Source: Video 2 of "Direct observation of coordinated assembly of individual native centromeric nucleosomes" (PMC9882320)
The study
The authors attach single, dye-labelled budding yeast centromere DNAs to a coverslip, add whole-cell extract of mitotically arrested Saccharomyces cerevisiae containing fluorescent kinetochore proteins, and use TIRF microscopy to follow centromeric nucleosome assembly. No cells are in view.

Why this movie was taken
It is an example from the real-time colocalization assay, cropped around one chromosome III centromere DNA. Left: Atto-647 centromere DNA, the molecule of interest at the centre. Middle: GFP-tagged Cse4, the yeast CENP-A histone variant (488 nm). Right: an mCherry-tagged protein (561/568 nm), probably Ndc10, a component of the centromere-binding CBF3 complex; if the file is S3, it is Scm3, the Cse4 chaperone. A spot in the middle or right panel at the DNA position reports that protein on the DNA. Protein channels were acquired every 5 s and DNA every 60 s, for 45 min; the printed clock runs from 00:00 to 45:00 min:sec. Scale bar 3 µm.

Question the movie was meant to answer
When, and for how long, is each labelled protein present at this single centromere DNA, and how do the two signals relate in time?

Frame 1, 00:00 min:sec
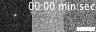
A single budding yeast centromere DNA, tethered to glass, is waiting in mitotic extract to be built into a nucleosome; it is the Atto-647 spot at the centre, and a second DNA is partly visible at the crop edge. In yeast, a point centromere of roughly 125 bp specifies the whole kinetochore site. From other work, the CBF3 complex, which includes Ndc10, recognises its CDEIII element, and the chaperone Scm3 brings Cse4 with histone H4. Centromeric DNA is a poor template for nucleosomes on its own, and stable Cse4 needs both Scm3 and the inner kinetochore complex Okp1/Ame1 (PMC11876619).

The experiment asks when Cse4-GFP and the mCherry-tagged partner arrive on this molecule, and whether each visit is a brief encounter or lasting incorporation. The partner is very probably Scm3: the study's two other three-panel recordings show the long-lived mCherry binding, before or after stable Cse4, that the captions give for Ndc10, which leaves the Scm3 recording for this one.

At 00:00 the DNA appears unoccupied: neither protein rises above the grain at its position. The Cse4-GFP panel carries a high, even haze, probably freely diffusing tagged protein plus extract autofluorescence, so a weak or very short binding event could be hidden. No Cse4 nucleosome is detectable yet, which makes this a baseline for later arrivals.

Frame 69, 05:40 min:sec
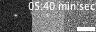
Cse4 is sampling the centromere and, at 05:40, is still on it. Cse4-GFP first touches the DNA for about 10 s at 01:30, then returns at 04:45 and stays at the DNA position through every 5 s frame to 05:40, nearly a minute. A single frame barely exceeds the grain, but a run of consecutive frames at one site is not what the haze produces by chance, so this is a real visit. Its signal roughly doubles after 05:25, which could mean a second Cse4 joining the first, or only GFP fluctuation.

The mCherry partner, probably Scm3, shows no spot on the DNA during either visit. Cse4 can thus reach the centromere without a detectable chaperone; an unlabelled or dark Scm3 could still have carried it. Whether this Cse4 is being wrapped or only held loosely will show in how long it stays. The DNA remains tethered throughout.

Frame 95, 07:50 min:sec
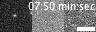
The centromere has lost its Cse4 again. Cse4-GFP stays on the DNA through 05:50 and is gone by 06:00, ending a visit of about 70 s that began at 04:45; nothing returns there through 07:50. Contact for about a minute followed by complete loss fits Cse4 that reached the DNA but was never stabilised. GFP bleaching could also end a signal, although Cse4 leaving is the simpler reading for so short a stay.

A bright Cse4-GFP spot also sits about 1 µm from the DNA at 07:15 to 07:30, where no Atto-647 spot is seen. It could be protein stuck to the glass or bound to a dark DNA, so tens of seconds at one place do not by themselves prove a centromere-specific contact; the exact match to the DNA does more to support the earlier visit.

The mCherry partner, probably Scm3, did not appear on the DNA during the visit or after it. That fits Cse4 failing to settle without its chaperone, though an unlabelled Scm3 would go unseen. The DNA is still tethered, so loss of the template does not explain the departure.

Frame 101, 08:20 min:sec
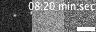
The centromere did not visibly change state: neither Cse4-GFP nor the mCherry partner holds a spot at the DNA position in consecutive 5 s frames from 07:50 to 08:20. Isolated bright grains in the Cse4 panel last one frame and occur away from the site as readily as on it, so I would not count them as visits. Cse4 may still be colliding with the DNA, but any contact is too short or too dim to stand out from the haze of extract.

The template is still there, since the Atto-647 image refreshed at 08:00 shows the DNA in place; the frames after that repeat the same DNA exposure. A second Atto-647 spot, cut off at the edge of the crop, is a neighbouring DNA. The continued wait fits a rare stabilising step, but does not show which factor is limiting.

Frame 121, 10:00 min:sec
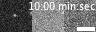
The central centromere is still waiting, while Cse4 has arrived on its neighbour. Neither Cse4-GFP nor the mCherry partner holds a spot at the central DNA between 08:20 and 10:00; a sharp Cse4-GFP grain at 08:55 and an mCherry grain at 09:10 both lie away from it and do not persist.

At the edge position matching the neighbouring DNA, Cse4-GFP appears at 09:30 and is present in every 5 s frame to 10:00, so this is a real association and not a stray grain. Two DNAs in the same extract are therefore occupied at different times, as expected if each waits independently for a chance encounter. No partner is seen with it, but the crop edge makes a weak one easy to miss.

The neighbour's Atto-647 spot is fainter in the 10:00 exposure while the central DNA stays in place, which suggests dye fluctuation or a small shift across the crop edge. Cse4 remaining at that spot indicates that the DNA is still attached.

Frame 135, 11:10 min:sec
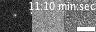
Cse4 remains on the neighbouring DNA while the central centromere stays empty. At the neighbour's edge position Cse4-GFP persists from 10:00 to 11:10 with only single-frame dips, so the visit that began at 09:30 has lasted at least 100 s. That is longer than the central DNA's earlier visit and shows that Cse4 can be held for over a minute here without a detectable partner, though the crop edge limits what can be seen of mCherry.

The neighbour's Atto-647 spot is faint through the repeated 10:00 exposure, then bright and sharp when the DNA image refreshes at 11:00, so that DNA was neither lost nor permanently bleached. The central DNA also looks tighter and slightly displaced at 11:00, so a small change in focus or registration could explain part of the dimming.

The central centromere holds no lasting Cse4 or partner. The mCherry grains at 11:00 and the Cse4 grain at 11:10 lie off its position.

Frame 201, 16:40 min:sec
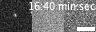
The central centromere receives another Cse4 and loses it. Cse4-GFP appears on the DNA at 12:10, stays through 12:50 and is gone by 12:55, a visit of about 45 s, again without a visible mCherry partner. From then to 16:40 neither protein holds a spot there. Together with the visits at 01:30 and 04:45, this makes Cse4 arrival repeated but unproductive: Cse4 finds the DNA every few minutes and falls off within about a minute. A step after arrival, and not arrival itself, therefore seems to limit nucleosome formation, although GFP bleaching could shorten the apparent visits.

The neighbouring DNA behaves alike. Its Cse4, present since 09:30, fades at about 12:35 after some three minutes, and a second visit lasts from 14:40 to 15:15. Both DNAs therefore capture and release Cse4. The neighbour's Atto-647 signal is weaker from 13:00 but still visible, so that DNA remains attached.

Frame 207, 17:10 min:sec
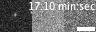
The centromere did not visibly change state: at 5 s sampling from 16:40 to 17:10, neither Cse4-GFP nor the mCherry partner holds a spot at the DNA position. This covers the interval more closely than the preceding 55 s samples, so a visit lasting even two or three frames would probably have shown if it was bright enough. A Cse4-GFP grain close to the site at 16:55 is gone by 17:00 and is no stronger than the flicker elsewhere. The mCherry speck at 16:55 lies well off the DNA and also lasts one frame.

The template is still tethered in the refreshed 17:00 Atto-647 image. Its slightly dimmer, rounder spot is within what focus or dye fluctuation could produce, so it says nothing about wrapping. The neighbouring DNA also remains at the crop edge, with no convincing return of Cse4 there. Both DNAs therefore persist without detectable lasting Cse4.

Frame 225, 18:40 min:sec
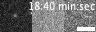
The central centromere did not visibly change its assembly state: neither Cse4-GFP nor the mCherry partner forms a spot at the DNA position in any of the views taken every 15 s from 17:10 to 18:40. That spacing argues against Cse4 being held for a minute or more, but contacts of a few seconds could fall between views or be lost in the extract haze. The mCherry streak at 18:40 lies well off the DNA and is absent 15 s earlier, so it is not evidence that the partner has bound.

The template is still tethered, but its Atto-647 spot is dimmer and more diffuse in the exposure first seen at 18:10, while the neighbouring DNA at the crop edge looks at least as bright. A uniform focus change would probably dim both, so dye fluctuation or tether motion on the central molecule seems somewhat likelier. With no protein signal there, the dimming does not suggest wrapping into a nucleosome.

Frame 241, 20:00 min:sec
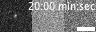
The centromere still lacks a detectable stable nucleosome: from 18:40 to 20:00, neither Cse4-GFP nor the mCherry partner forms a spot at the central DNA position. Views 10 to 15 s apart argue against retention for tens of seconds, though briefer or dim contacts could be missed. The Cse4-GFP grain at 19:45 and the mCherry grain at the crop edge at 20:00 both lie away from this DNA.

The template itself persists. Its Atto-647 spot is dim after the 19:00 refresh but compact and bright at 20:00, so the earlier dimming was reversible, through dye fluctuation, tether motion or focus, and not permanent bleaching. The neighbouring DNA fades from about 19:05 and is not distinct at 20:00. Its dye may have gone dark again, but the central spot also shifts slightly toward that edge, so a small drift could have carried the neighbour partly out of the crop; its loss cannot be inferred.

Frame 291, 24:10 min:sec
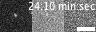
The centromere now acquires lasting Cse4, and it does so together with the mCherry partner. Neither signal is on the DNA at 20:55; at 21:00 both appear, within the same 5 s. The partner stays about 45 s, to 21:45, with frame-to-frame dips, then leaves, while Cse4-GFP remains at the site to 24:10. The earlier Cse4 visits came without a visible partner and all ended; the one that coincides with the partner is the first to last. This is what is expected if the partner is Scm3, delivering Cse4 or helping it settle and then leaving. From other work, Scm3 stabilises Cse4 on centromeric DNA, and wrapping should displace it from Cse4's histone fold (PMC11876619). Wrapping itself is not reported here.

Cse4-GFP roughly doubles at 22:05 to 22:35, then returns to its usual level. A second Cse4 may have joined and left or bleached, since a nucleosome has room for two copies, but GFP fluctuation is possible. An isolated mCherry spot at 22:45 could be a very brief return of the partner.

The neighbouring DNA also carries Cse4 from about 20:35 to 21:45 and loses it, with no partner seen at the crop edge. It is itself visible again at 22:00, so that DNA was not lost.

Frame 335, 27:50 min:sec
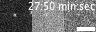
The centromere keeps its Cse4 without interruption. Cse4-GFP sits at the DNA position throughout 24:10 to 27:50: nearly all of the 5 s frames stand above the level of the empty DNA, and the average brightness stays constant. Single frames dip into the haze, but none of these dips lasts, so one retained Cse4 explains the record far better than release and rebinding. By 27:50 it has stayed almost seven minutes, against about a minute for the earlier visits, so the association has changed in kind. A wrapped nucleosome would account for this, though the movie reports residence and not wrapping.

The mCherry partner, probably Scm3, is absent for almost all of this time, so Cse4 no longer needs a visible chaperone to stay. An isolated frame at 27:20 may be noise, and a weak spot at 27:50 may be the start of a return.

The Atto-647 spot is dim at 25:00 to 26:00 and bright again from 27:00 while Cse4 is unchanged, so the DNA dye's brightness says nothing about occupancy.

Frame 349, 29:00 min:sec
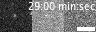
Cse4 stays on the centromere while the mCherry partner pays it a second visit. The partner is on the DNA from 27:50 to about 28:05 and gone by 28:15; it may return for 5 to 10 s at 28:55. These visits are much shorter than the 45 s at Cse4's arrival, and Cse4-GFP keeps its usual brightness before, during and after them. The partner therefore appears to touch a centromere that already carries Cse4, without replacing or dislodging it. For Scm3 this fits other work showing that the chaperone keeps exchanging at kinetochores through mitosis and can also bind Cse4's N-terminal tail (PMC11876619). The visit at 28:55 rests on about two frames and remains uncertain.

The dips in Cse4-GFP, such as at 28:25, last only a frame or two, as expected of one or two GFPs near the detection limit. The DNA remains tethered, dimmer at 29:00, with no matching change in Cse4.

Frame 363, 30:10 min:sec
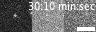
Cse4 is held on the central centromere. Cse4-GFP stands above the empty-DNA level in every 5 s frame from 29:00 to 30:10, at the same average brightness as over the previous six minutes, so the weaker moments at 29:45 and 30:00 are fluctuations of a bound signal and not departures. Residence since 21:00 now exceeds nine minutes. This is what a stabilised nucleosome would give, although residence alone does not show that the DNA has wrapped.

The mCherry partner, probably Scm3, has no spot on the DNA after 29:00, so Cse4 stays without it, as a chaperone that leaves after delivery would predict.

The DNA remains tethered, and its Atto-647 spot is brighter at the 30:00 refresh while Cse4 is unchanged, so the two signals vary independently.

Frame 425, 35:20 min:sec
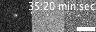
The central centromere retains Cse4, now for over fourteen minutes. Cse4-GFP is present in nearly all the 5 s frames from 30:10 to 35:20 at an unchanged average level, so its apparent weakness at 31:55, 32:45 and 33:35 is single-frame fluctuation. Steady brightness also argues against much GFP bleaching over this time.

The mCherry partner, probably Scm3, touches the occupied DNA for 10 to 15 s at 33:25, and appears again at 35:20. These short contacts resemble the one at 28:00: the chaperone seems to exchange on a centromere that already has its Cse4, and does not settle. With only a few frames each, chance coincidence is unlikely but not excluded.

From about 32:45 mCherry also appears repeatedly at a second place, about 2 µm from the DNA, with no Atto-647 or Cse4 signal there. It is probably protein sticking to glass or to a DNA with a dark dye, and it shows that the partner can still be detected late in the record.

The DNA stays tethered throughout.

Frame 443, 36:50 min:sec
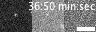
Cse4 stays on the centromere through another short visit by the mCherry partner. The partner, probably Scm3, is present from 35:20 to 35:35, about 15 to 20 s, and is gone at 35:40. Cse4-GFP is above the empty-DNA level in every frame from 35:25 to 36:50, at the same average brightness with and without the partner. So the partner neither brings visible extra Cse4 nor removes any; it binds and leaves an occupied centromere, in keeping with chaperone exchange after deposition.

The contrast with the first meeting is clear: at 21:00 the partner arrived with Cse4 and stayed about 45 s, whereas the later contacts with retained Cse4 last some 5 to 20 s. The first, longer meeting may be the deposition step, though one molecule cannot prove it.

The refreshed Atto-647 image at 36:00 shows the template still tethered, somewhat dimmer.

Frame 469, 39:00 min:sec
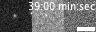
Cse4 remains on the central centromere. Cse4-GFP is above the empty-DNA level in almost every frame from 36:50 to 39:00; its mean brightness is close to that of the preceding minutes, so the dim-looking stretch from 37:35 to 38:15 is not a loss. Residence since 21:00 has reached 18 minutes.

At 39:00 the Cse4 spot and the DNA spot are displaced slightly in the same direction, and the neighbouring DNA comes more fully into the crop. This is probably field drift, and the shared shift supports Cse4 being on this DNA.

The mCherry partner, probably Scm3, has no spot there. Its bright spot at 37:30 to 38:10, with short gaps, lies about 2 µm away, at the same DNA-free place where it appeared from 32:45. Scm3 absence during continued Cse4 residence fits a nucleosome that no longer depends on its chaperone, unless the bound copy is unlabelled.

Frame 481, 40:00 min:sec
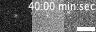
Cse4 is still held on the central centromere: Cse4-GFP stands above the empty-DNA level in every 5 s frame from 39:05 to 40:00, at its usual brightness, so the fainter look at 39:10 is ordinary fluctuation. The unbroken record now spans 19 minutes, which one retained molecule, or pair, explains much better than exchange; exchange faster than the 5 s frames cannot be excluded.

At the refreshed 40:00 exposure, the DNA and Cse4 spots both sit slightly closer to the neighbour's edge than at 39:00, which further supports Cse4 being at this DNA. The same drift could have carried the neighbour out of the crop, so its disappearance need not mean loss.

The mCherry partner shows no spot on the DNA; its signal at 39:45 to 40:00 lies at the DNA-free place seen before. Cse4 thus persists without a detectable partner, as expected if Scm3 leaves after delivery.

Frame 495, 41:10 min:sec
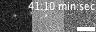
Cse4 stays on the central centromere. Cse4-GFP keeps its usual average level from 40:00 to 41:10; the drops at 40:10 and 41:00 last single frames and recover at once, so they are fluctuations in a dim label and not release and rebinding.

At the 41:00 refresh, the DNA sits slightly farther from the neighbour's edge. The 41:10 Cse4 spot is displaced in the same direction, again supporting Cse4 on this DNA. A signal returns at the neighbour's position, so drift and not loss probably explains its absence at 40:00.

The mCherry partner, probably Scm3, forms no spot on this DNA, though it keeps appearing at the DNA-free place about 2 µm away. Detection of the partner has therefore not failed, and its absence from the occupied centromere suggests that Cse4 no longer needs it bound.

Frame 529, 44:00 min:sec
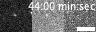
Cse4 remains on the central centromere, though its signal weakens for a time. From 41:15 to 42:15 Cse4-GFP averages about 70% of its usual level and dips toward the haze at 41:40 and 42:00, but each dip lasts one frame and the spot never leaves; from 42:20 to 44:00 it is back at full strength. Focus, GFP blinking or a brief loss of one of two Cse4 copies could each explain this. Complete loss and replacement is unlikely, since no gap exceeds a frame or two.

The mCherry partner, probably Scm3, forms no spot on this DNA. It is bright about 2 µm away from 42:30 to 44:00 with brief gaps, at the place without matching Atto-647 or Cse4 signal where it has appeared since 32:45. This is probably protein stuck to glass or to a DNA with a dark dye. It shows that the partner would be detectable at the centromere, apart from an unlabelled or bleached copy.

Both DNAs remain tethered.

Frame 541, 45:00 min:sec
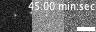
The central centromere ends the record with its Cse4 still in place. Cse4-GFP stays at its usual average level from 44:00 to 45:00, including 44:30 to 44:50, with only a one-frame dip at 44:25. The association that began at 21:00 has therefore lasted at least 24 minutes and is cut off by the end of imaging and not by release.

The mCherry partner, probably Scm3, forms no spot on this DNA; its signal at the DNA-free place lasts until 44:10 and is gone by 44:15. The refreshed 45:00 exposure shows both DNAs still tethered.

Over the whole record, Cse4 visited this DNA three times without a visible partner, for about 10, 70 and 45 s, and left each time. At 21:00 it arrived together with the partner, which stayed about 45 s, and then it never left, while the partner came back only for short contacts. This is the course expected if Scm3 converts a weak encounter into stable Cse4, but one molecule cannot show cause, and residence is not direct proof of wrapping.

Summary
A yeast point centromere must capture Cse4 and wrap a nucleosome. From other work, CBF3 (including Ndc10) recognises the DNA, centromeric DNA is a poor template, and stable Cse4 needs Scm3 and Okp1/Ame1 (PMC11876619). Here a single tethered centromere DNA in mitotic extract first caught and lost Cse4-GFP three times: for about 10 s at 01:30, 70 s from 04:45 and 45 s from 12:10, each time without a visible mCherry partner. At 21:00 Cse4 and the partner arrived together within one 5 s frame. The partner left after about 45 s; Cse4 stayed to the end, at least 24 minutes, with only momentary dips. The partner returned to the occupied DNA for short contacts, at 27:50 to 28:05, 33:25 to 33:35 and 35:20 to 35:35, and perhaps at 28:55. The partner is very probably Scm3, because the study's other two three-panel recordings fit its two Ndc10 examples. The DNA stayed tethered throughout. The centromere therefore passed from repeated, short Cse4 visits to lasting Cse4 at the moment the partner was present. Wrapping was not reported.

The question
Largely answered. Cse4 is on the DNA briefly three times before 13:00 and continuously from 21:00 to 45:00. The partner is present for about 45 s from 21:00 and for some 5 to 20 s on three or four later occasions. Stable Cse4 begins with the partner, to within 5 s, and outlasts it by more than 23 minutes. Individual frames are close to the haze, so visits shorter than about two frames, exchange within 5 s and unlabelled copies cannot be excluded; bleaching could shorten apparent visits, although Cse4-GFP stays bright for 24 minutes.

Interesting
1. Cse4 visits without the partner all ended, and the one that began with it lasted. Scm3 may turn a weak Cse4–DNA contact into a stable one and not merely deliver it. Moderate confidence, since the pattern matches other work but this is one molecule. Test: compare Cse4 lifetimes with and without Scm3 over many DNAs, and in Scm3-depleted extract.

2. The partner revisits the loaded centromere for some 5 to 20 s without changing the Cse4 signal. Scm3 may exchange on a finished nucleosome, perhaps through Cse4's N-terminal tail. Low to moderate confidence: each visit spans a few frames. Test: count visits on DNAs with and without Cse4, and with Cse4 lacking the tail site that binds Scm3.

3. Cse4-GFP doubles briefly at 22:05 to 22:35, soon after stable arrival. A second Cse4 copy may join and then leave or bleach. Low confidence, since GFP brightness fluctuates. Test: count bleaching steps on many DNAs after washing out the extract.

4. The neighbouring DNA, if it is also a centromere, holds Cse4 at 09:30 to 12:35, 14:40 to 15:15 and 20:35 to 21:45 but never keeps it, and shows no partner. Identical templates may differ only in whether the stabilising encounter happens. Low confidence because of the crop edge. Test: analyse the uncropped field.

